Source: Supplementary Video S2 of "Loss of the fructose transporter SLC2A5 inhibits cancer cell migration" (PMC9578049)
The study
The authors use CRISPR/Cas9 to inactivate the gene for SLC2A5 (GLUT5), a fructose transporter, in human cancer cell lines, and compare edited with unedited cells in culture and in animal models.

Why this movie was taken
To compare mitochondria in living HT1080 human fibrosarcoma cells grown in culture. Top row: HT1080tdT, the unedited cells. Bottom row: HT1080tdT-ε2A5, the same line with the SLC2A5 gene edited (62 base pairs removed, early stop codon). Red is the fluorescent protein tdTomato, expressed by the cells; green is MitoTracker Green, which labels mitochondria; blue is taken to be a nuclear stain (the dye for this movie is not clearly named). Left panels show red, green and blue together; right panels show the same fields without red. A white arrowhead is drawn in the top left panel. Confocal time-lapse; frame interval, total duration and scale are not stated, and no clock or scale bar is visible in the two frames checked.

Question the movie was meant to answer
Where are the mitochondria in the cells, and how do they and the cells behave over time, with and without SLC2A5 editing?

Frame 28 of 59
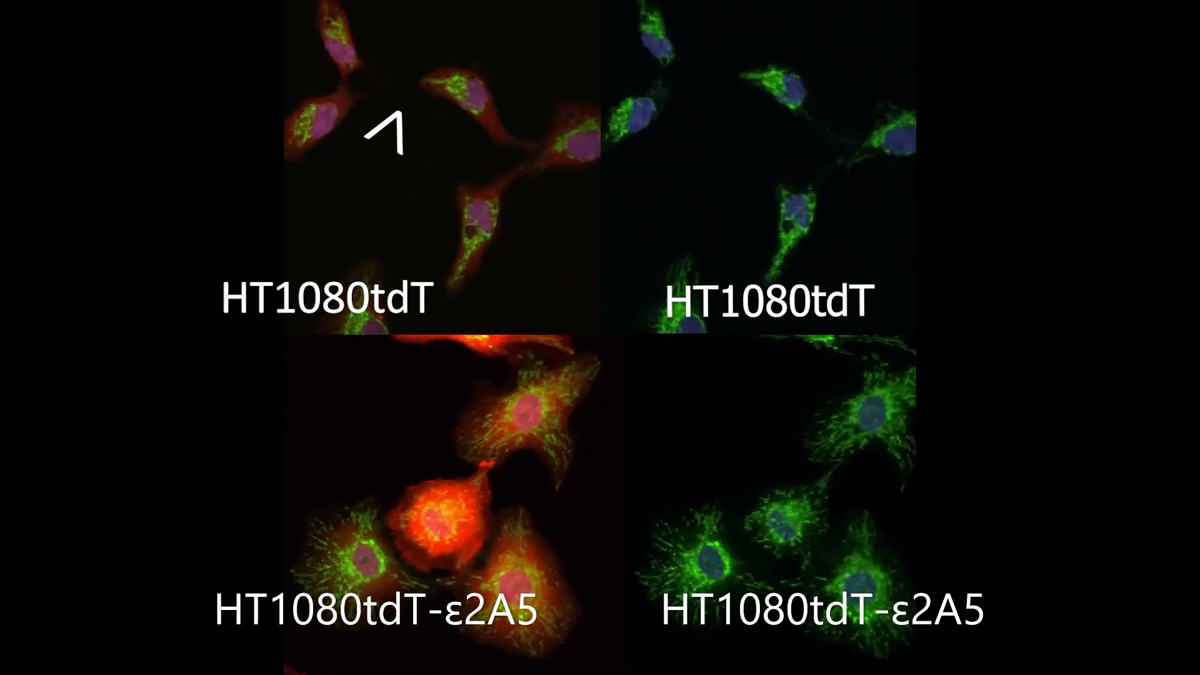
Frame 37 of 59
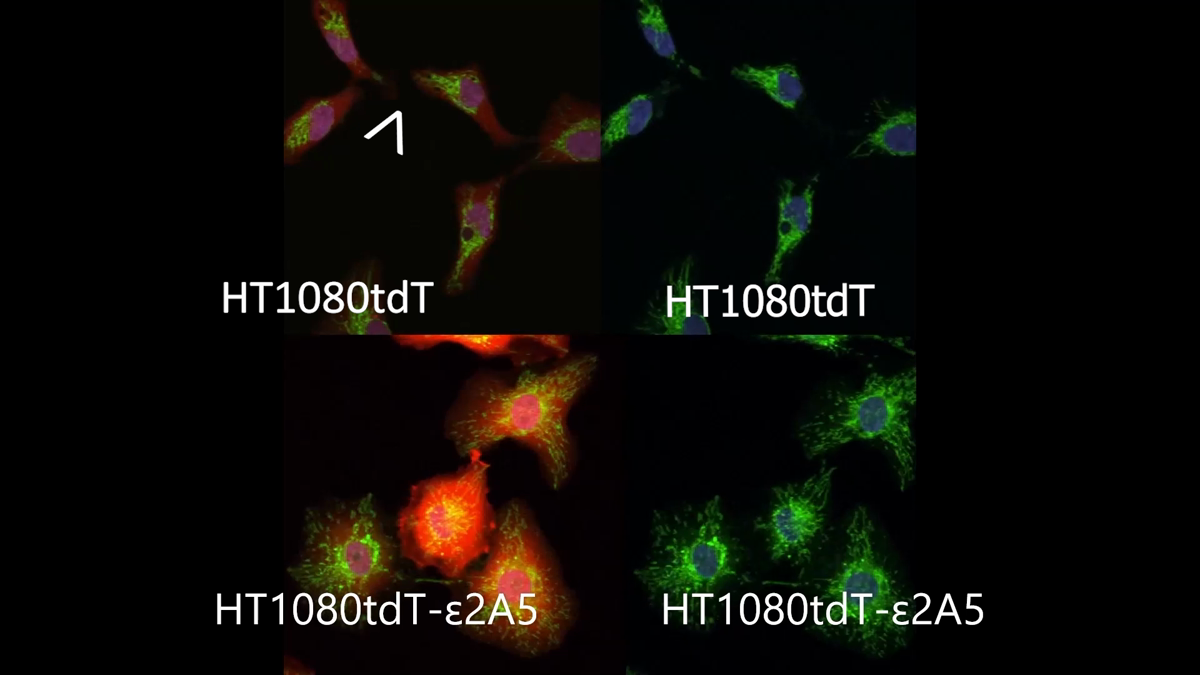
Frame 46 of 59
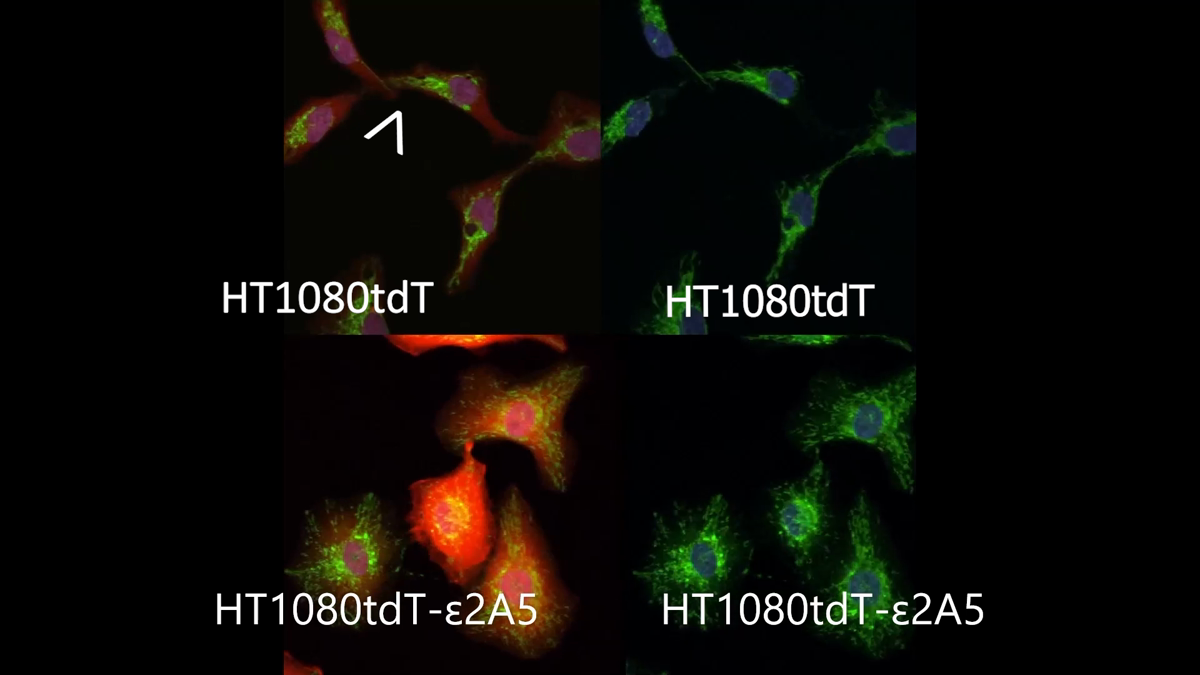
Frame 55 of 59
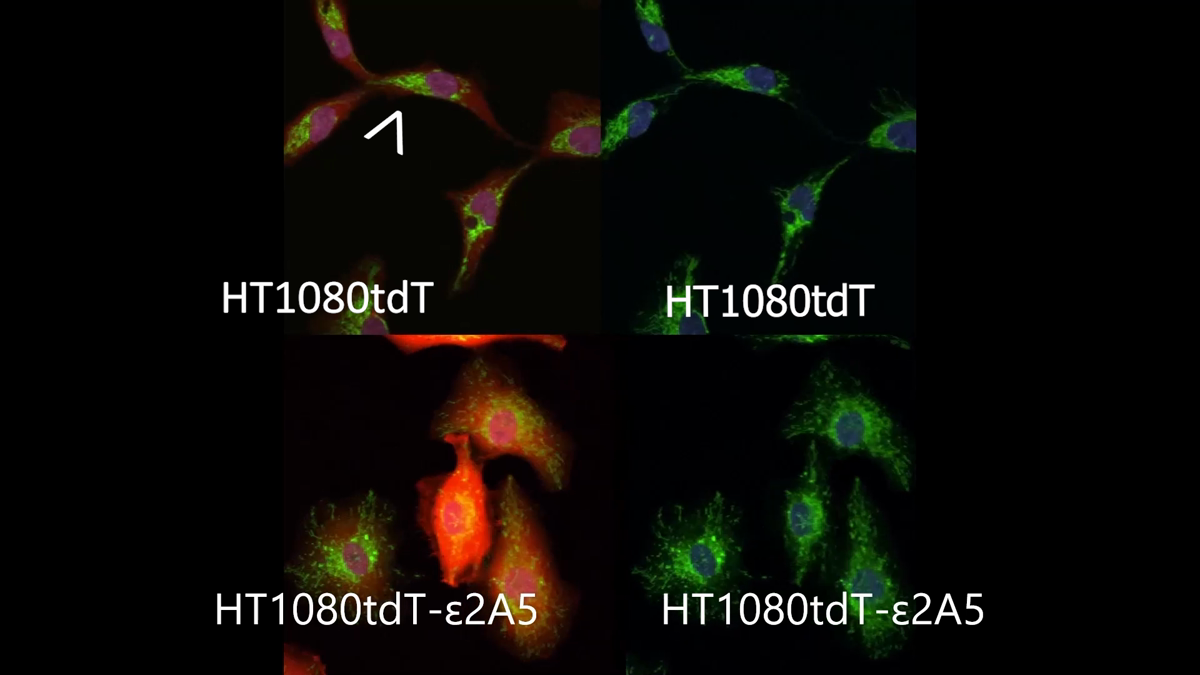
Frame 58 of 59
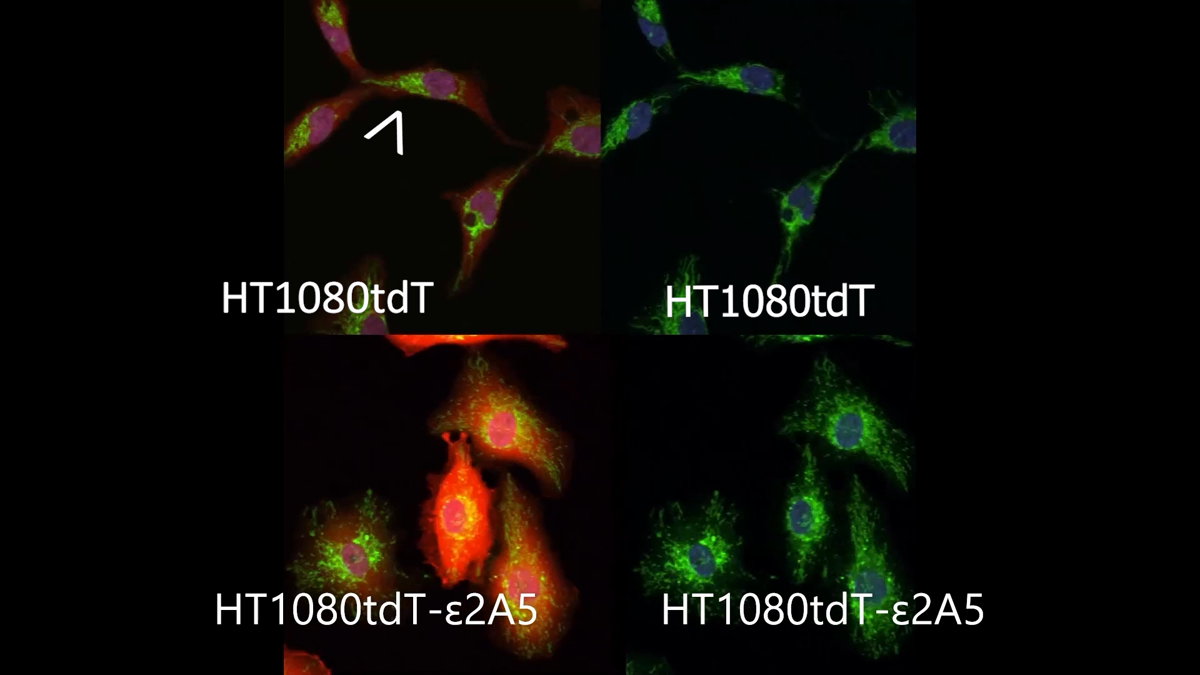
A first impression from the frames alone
Mitochondria empty from and refill an intercellular process, partly independently of the process itself. Seen: the mitochondrial strand withdraws while a tdTomato link remains (frames 22-28), the link nearly disappears (about 34), it reforms, mitochondria span it (by 46), they retreat near 55 and reappear together at 58. Inference: mitochondrial entry is gated separately from membrane extension, for example by adaptor switching or microtubule entry, and retreat may respond to tension or contact. Repetition in one place makes a single chance detachment insufficient, but two overlapping processes and focus changes remain possible. Transfer is not shown.

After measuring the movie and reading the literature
Mitochondria come and go where two cells touch
At one contact between two cancer cells, mitochondria from one cell pulled back, the contact briefly vanished, and mitochondria then came in from both cells, so the apparent emptying and refilling of one bridge is probably two overlapping cell arms taking turns, although the movie cannot show the boundary between them.

What would decide this cannot be run on the movie: cells in two colours, a marker of the cell boundary, z-stacks and labelled microtubules. The one substitute, looking for two red ridges across the link, found them in at most 3 of 40 sections. The account below covers one contact between one pair of unedited HT1080 cells.

The file's 59 frames are 20 distinct images shown three times, so several steps rest on a single time point.

Seen: at the start, mitochondria of the right-hand cell reach along the link. By frame 19 their reach is about a quarter of the original, and it stays so to frame 28, while red remains. At frame 34 the link is at background in both colours. It is faint at 37, and mitochondria are continuous across it by 43.

Also seen: the mitochondria are not one strand going back and forth. The first strand belongs to the right cell. After the break, much of the filling comes from the lower cell. At frame 55 only a short stretch on the right side is empty; the lower cell's strand stays. The second retreat is therefore not confirmed for the strand as a whole.

Inferred: two overlapping arms take turns, about 55%. At frames 1-13 the strand ends on a fork diverging from the lower cell's arm, and red in the link narrows and shifts sideways as the strand goes.

Against this: strand reach correlates with total red (rho 0.77), but not with red outside mitochondrial pixels (rho 0.39, p=0.22). Spill of mitochondrial signal into red may cause much of the first result. Frame-to-frame changes of red and green also fail (rho 0.36, p=0.13), and red is flat at frames 13-25 while the strand shortens. These results leave separate control of mitochondrial entry open, about 20%, though with no evidence on how it would work.

Focus falls across the unedited cells at frames 16-22 and exaggerates the emptying. It recovers at 25, with the strand still short.

One other arm, at the arrowhead, behaves similarly by eye. The paper's two other movies cannot test the point.

The paper describes only forward movement of mitochondria in this movie (Figs 9 and 10). Mitochondria moving in bridges between cells are known, and the nearest paper opened, PMC8349290, considers chance distribution when a bridge forms and tests transfer with two colours. What is left is one ordinary example, of low interest.

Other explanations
1. Mitochondrial entry gated separately from the arm, about 20%. For: flat red at frames 13-25 while green falls; non-mitochondrial red uncorrelated with strand reach; local green gap with red present at 55. Against: the lower strand does not retreat at 55; the early and late strands come from different cells; no microtubule or adaptor label; 1 event.
2. Focus or movement out of plane as the main cause, about 15%. For: lowest sharpness at frames 16-22 across unedited cells; green rises from 0.35 to 1.19 at 25; the break at 34 is 1 time point in what appears to be one plane. Against: sharpness recovers at 25 while the strand stays short; at 34 other structures are in focus. It surely contributes at 16-22.
3. Mitochondrial transfer through an open tube, about 5%. Strands meeting at 43-46 would look alike; one colour cannot show a crossing.
4. Bleaching, under 2%. Perinuclear reference does not decline (66 at frame 1; 72-107 from frame 25).
Remaining few percent: something else.

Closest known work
Nearest opened: PMC8349290 (passages). Live MitoTracker Green imaging of mitochondria in bridges between senescent fibroblasts; notes that bridge mitochondria may simply reflect chance distribution when the bridge forms, and uses two-colour coculture. Same: mitochondria moving in cell-cell bridges. Left as new here: one contact in HT1080 cells where withdrawal, a break and refilling from the other cell follow each other; no new mechanism.
PMC5187409 (passages): KIF5B, Miro1/2 and syntaphilin control mitochondrial positioning at the tumour-cell periphery and protrusions. Differs: no two-cell cycle in passages read.
PMC10598779 (passages): mitochondria in glioblastoma nanotubes at 5-10 min intervals. Differs: substrate-free tubes.
PMC9578049 (source, passages): same movie; forward movement only.
Abstracts seen in search only, not opened: PMC3302868 (nanotubes in mesothelioma), PMC6041267 (Arf6 and outward mitochondrial traffic), PMC6874589 (Drosophila stem-cell protrusions).

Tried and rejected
Wrong panel offsets gave black green panels and were replaced. Nucleus tracking by blue threshold failed. A check's path at frame 34 detoured through the other link; the previous path was reused afterwards. Red correlation with strand reach was first taken as strong support for two arms; after masking mitochondrial pixels it fell to rho 0.39, p=0.22, so it is no longer relied on. Two-ridge search: at most 3 of 40 sections; it had no positive control, so failure to find ridges does not prove a single arm. Other correlations: normalised green versus red width 0.70 (p=0.012) at frames 1-34, 0.34 (p=0.37) at 34-58 and 0.48 (p=0.03) over all. Edited row viewed: no break-and-refill cycle seen, not measured.

